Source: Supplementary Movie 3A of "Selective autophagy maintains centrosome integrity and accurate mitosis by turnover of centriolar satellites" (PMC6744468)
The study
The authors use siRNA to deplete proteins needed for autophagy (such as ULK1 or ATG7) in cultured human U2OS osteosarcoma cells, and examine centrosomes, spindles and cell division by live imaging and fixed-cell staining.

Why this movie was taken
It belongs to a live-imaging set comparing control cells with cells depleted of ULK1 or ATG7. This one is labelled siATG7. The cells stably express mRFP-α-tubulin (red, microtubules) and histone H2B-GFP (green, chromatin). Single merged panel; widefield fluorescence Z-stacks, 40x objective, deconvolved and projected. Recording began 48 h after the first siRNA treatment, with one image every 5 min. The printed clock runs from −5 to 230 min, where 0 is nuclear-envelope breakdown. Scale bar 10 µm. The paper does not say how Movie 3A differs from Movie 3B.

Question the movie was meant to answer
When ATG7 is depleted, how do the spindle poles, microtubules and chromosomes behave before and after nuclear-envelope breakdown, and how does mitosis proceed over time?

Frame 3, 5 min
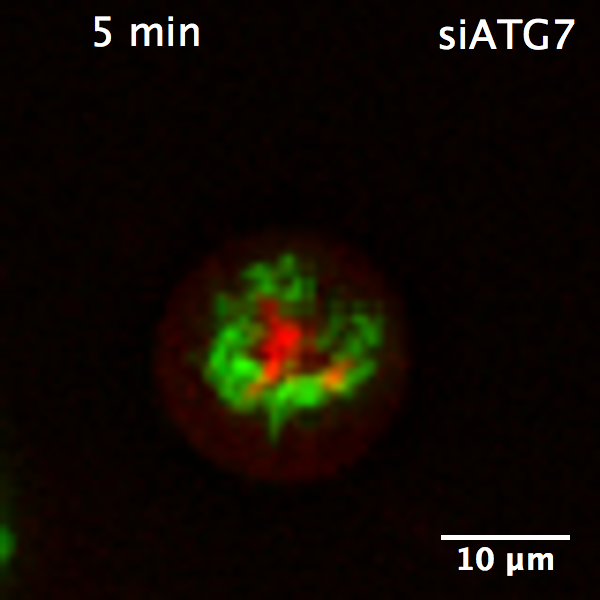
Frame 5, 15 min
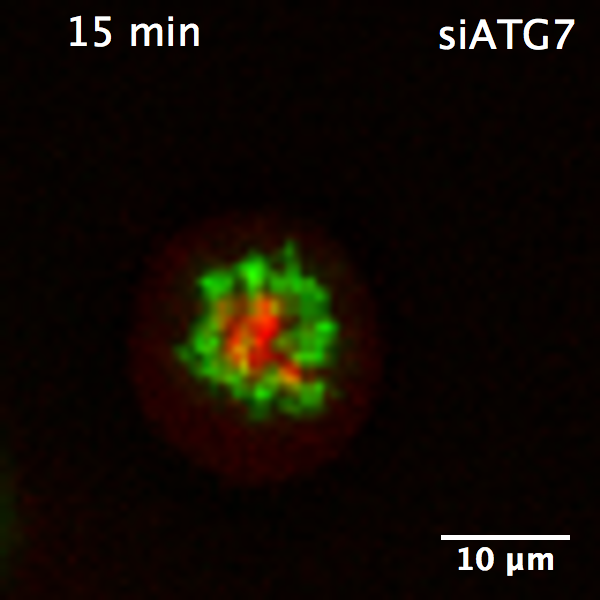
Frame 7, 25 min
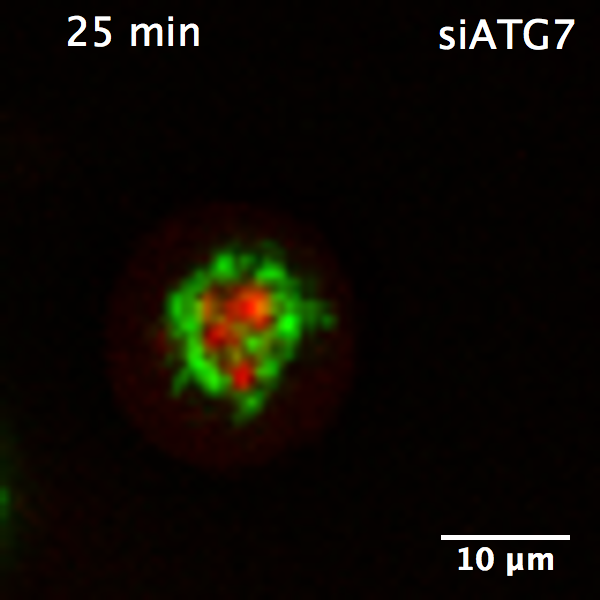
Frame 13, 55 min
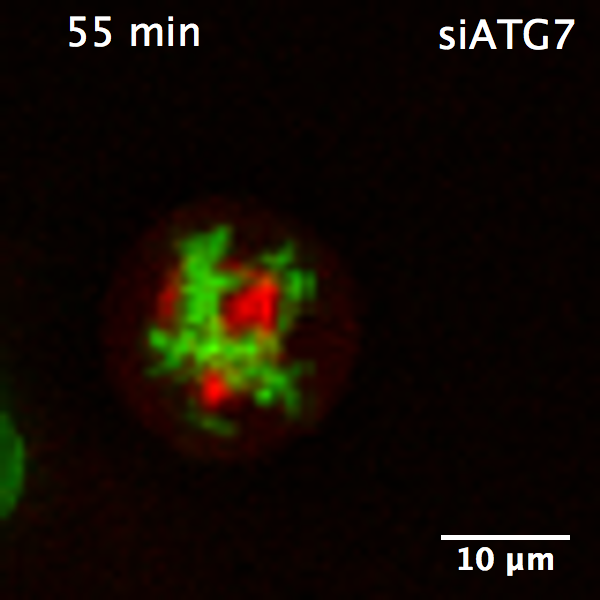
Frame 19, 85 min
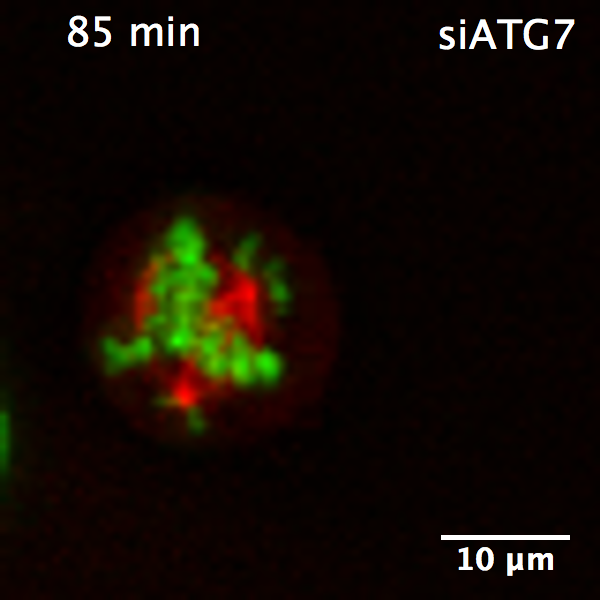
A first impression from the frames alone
Near-bipolar spindle becomes tripolar well after envelope breakdown. Seen: two tubulin foci at −5 and 0 min. At 40-45 min a chromatin band lies between the compact pole and the larger tubulin mass. By 55 min a separate third focus is present with chromatin arms between poles, and this layout holds to the end. Known: poles can be extra centrosomes from before mitosis, or can arise in mitosis by PCM fragmentation or centriole disengagement, often when chromosome forces build. Inference: the third pole resolves just as a plate starts to form, which would fit a weak pole yielding under spindle force. It also comes long before the late scattering, so prolonged arrest probably did not cause it. Extra centrosomes clustered inside the two early foci remain an equally live explanation.

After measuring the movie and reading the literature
Third spindle spot appears before the brief plate
In the one ATG7-depleted cell filmed, a third spindle pole forms after the nuclear envelope breaks down, but a third spot is already visible about 20 minutes before the stage when it was thought to break off, and the authors themselves show and mark this pole.

The first reader saw a near-bipolar spindle at 40-45 min gain a third pole by 55 min, and suggested a weak pole giving way just as a plate formed.

What could not be tested comes first. There are no z-stacks, so rotation cannot be told from true merging; there is no centriole or PCM label in this cell, so the cause is untested. Everything below rests on one siATG7 cell.

The lasting tripolar state is real. From 50 min three separate tubulin maxima are present in 37 of 37 frames, in a triangle with sides of 6-8 µm. A chromatin band does lie between two bodies at 40-45 min, and only two separate there.

The proposed order of events does not hold. A test that counts only maxima standing clear of brighter ones gives two at 5-20 min, three at 25-35 min, two at 40-45 min, then three. The 30 min spot is firm; those at 25 and 35 min are weaker. They lie on the same flank at nearly the later distances. So a third focus precedes the plate-like view, and the argument that plate tension first broke a bipolar spindle loses its support. That the early and late foci are one body is inferred. A separate early fragment followed by a new late pole is less likely but not excluded. My impression of a lobed mass at 5-20 min is not a measured split.

In the control cell the same test gives exactly two poles in 9 of 9 frames from 5 to 45 min. The one siULK1 cell looks irregular early, but the test does not find a stable third pole in it. The sequence therefore repeats in 0 of 1 other depleted cells; Movie 3B is the same cell again.

The paper already shows this. Its text says poles fragment rapidly after breakdown and form alternative poles. Fig. 1b prints this cell with the extra spots at 30 min, and Movie 3B carries an arrow toward the third pole from 50 min. Fixed-cell scoring favours PCM fragmentation and abnormal centrin over amplification or disengagement; which applies here is unknown. Fig. 2 shows chromatin only; Fig. 8 and Supplementary Figs 1-2 give fixed-cell support.

Late bipolar-to-tripolar splitting is itself known from CENP-W loss, and the suggested force tests were done for Aurora-A loss in U2OS. What is left unremarked is a two-frame plate-like view in one cell, which rotation could explain.

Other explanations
1. Late yielding of a weak pole under chromosome force once a plate forms. For: two bodies at 40-45 min, brighter third focus from 50 min; such late splitting is known after CENP-W loss. Against: third focus at 25-35 min before any plate. About 0.15; a separate early fragment plus a new late pole is not excluded. Force may also spread existing pieces.
2. Extra centrosomes clustered in the two prophase foci. For: not excluded by tubulin; about 20% of multipolar mitoses in depleted cells were put down to amplification. Against: a minority, and interphase counts not raised. About 0.2.
3. Centriole disengagement. Called negligible in fixed cells. About 0.05.
4. Non-centrosomal microtubule focus near chromosomes. For: early focus small and peripheral. Untested. About 0.15.
5. Rotation under projection explains the apparent 2-to-3 change at 45-50 min. For: a rounded cell, focus seen before and after. Untested without z-stack. About 0.55; compatible with the best explanation.
6. Cohesion fatigue from long arrest. Against: third focus by 25-50 min. Below 0.03.

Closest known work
PMC6744468 (source; opened): same cell, same pole, arrowed; only the brief 40-45 min view is unremarked.
PMC4198083 (opened), nearest independent paper: CENP-W loss in HeLa, tubulin/H2B live; bipolar 0-30 min, new pole at 36 min, tripolar layout, over 40% of 140 mitoses gaining poles, reduced by nocodazole. Same: a tripolar spindle arising within mitosis. Differs: kinetochore defect, and all cases began bipolar; here a third focus precedes the plate-like view. Nothing mechanistic is left as new.
PMC3226445 (opened): Aurora-A loss in U2OS, pole fragmentation needs Eg5 and Nuf2-supported attachment; the proposed force tests, for another protein.
PMC6073210, PMC10042829, PMC3480484, PMC2719800 (not opened; abstracts only): ADD1, DYNLRB2 and CEP90 pole integrity; coalescence of multipolar spindles.

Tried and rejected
Peak-over-noise counting: finds the obvious poles but also internal maxima in the control, so it was replaced by a separateness (saddle) test. First run of that test masked the grey movies wrongly; only its main-movie values are used, and a check redid the others. The saddle test finds both control poles in 9 of 9 frames, so it can detect a clear case. It did not support my earlier wording that the siULK1 cell has three or more masses, nor a measured split at 5-20 min; both claims are withdrawn. Pre-existing third centre at 0 min: rejected, within false-peak range. Movie 3B as replicate: rejected, same cell. Growth of the third pole not claimed (projection, saturated main poles). Repeated frames excluded.

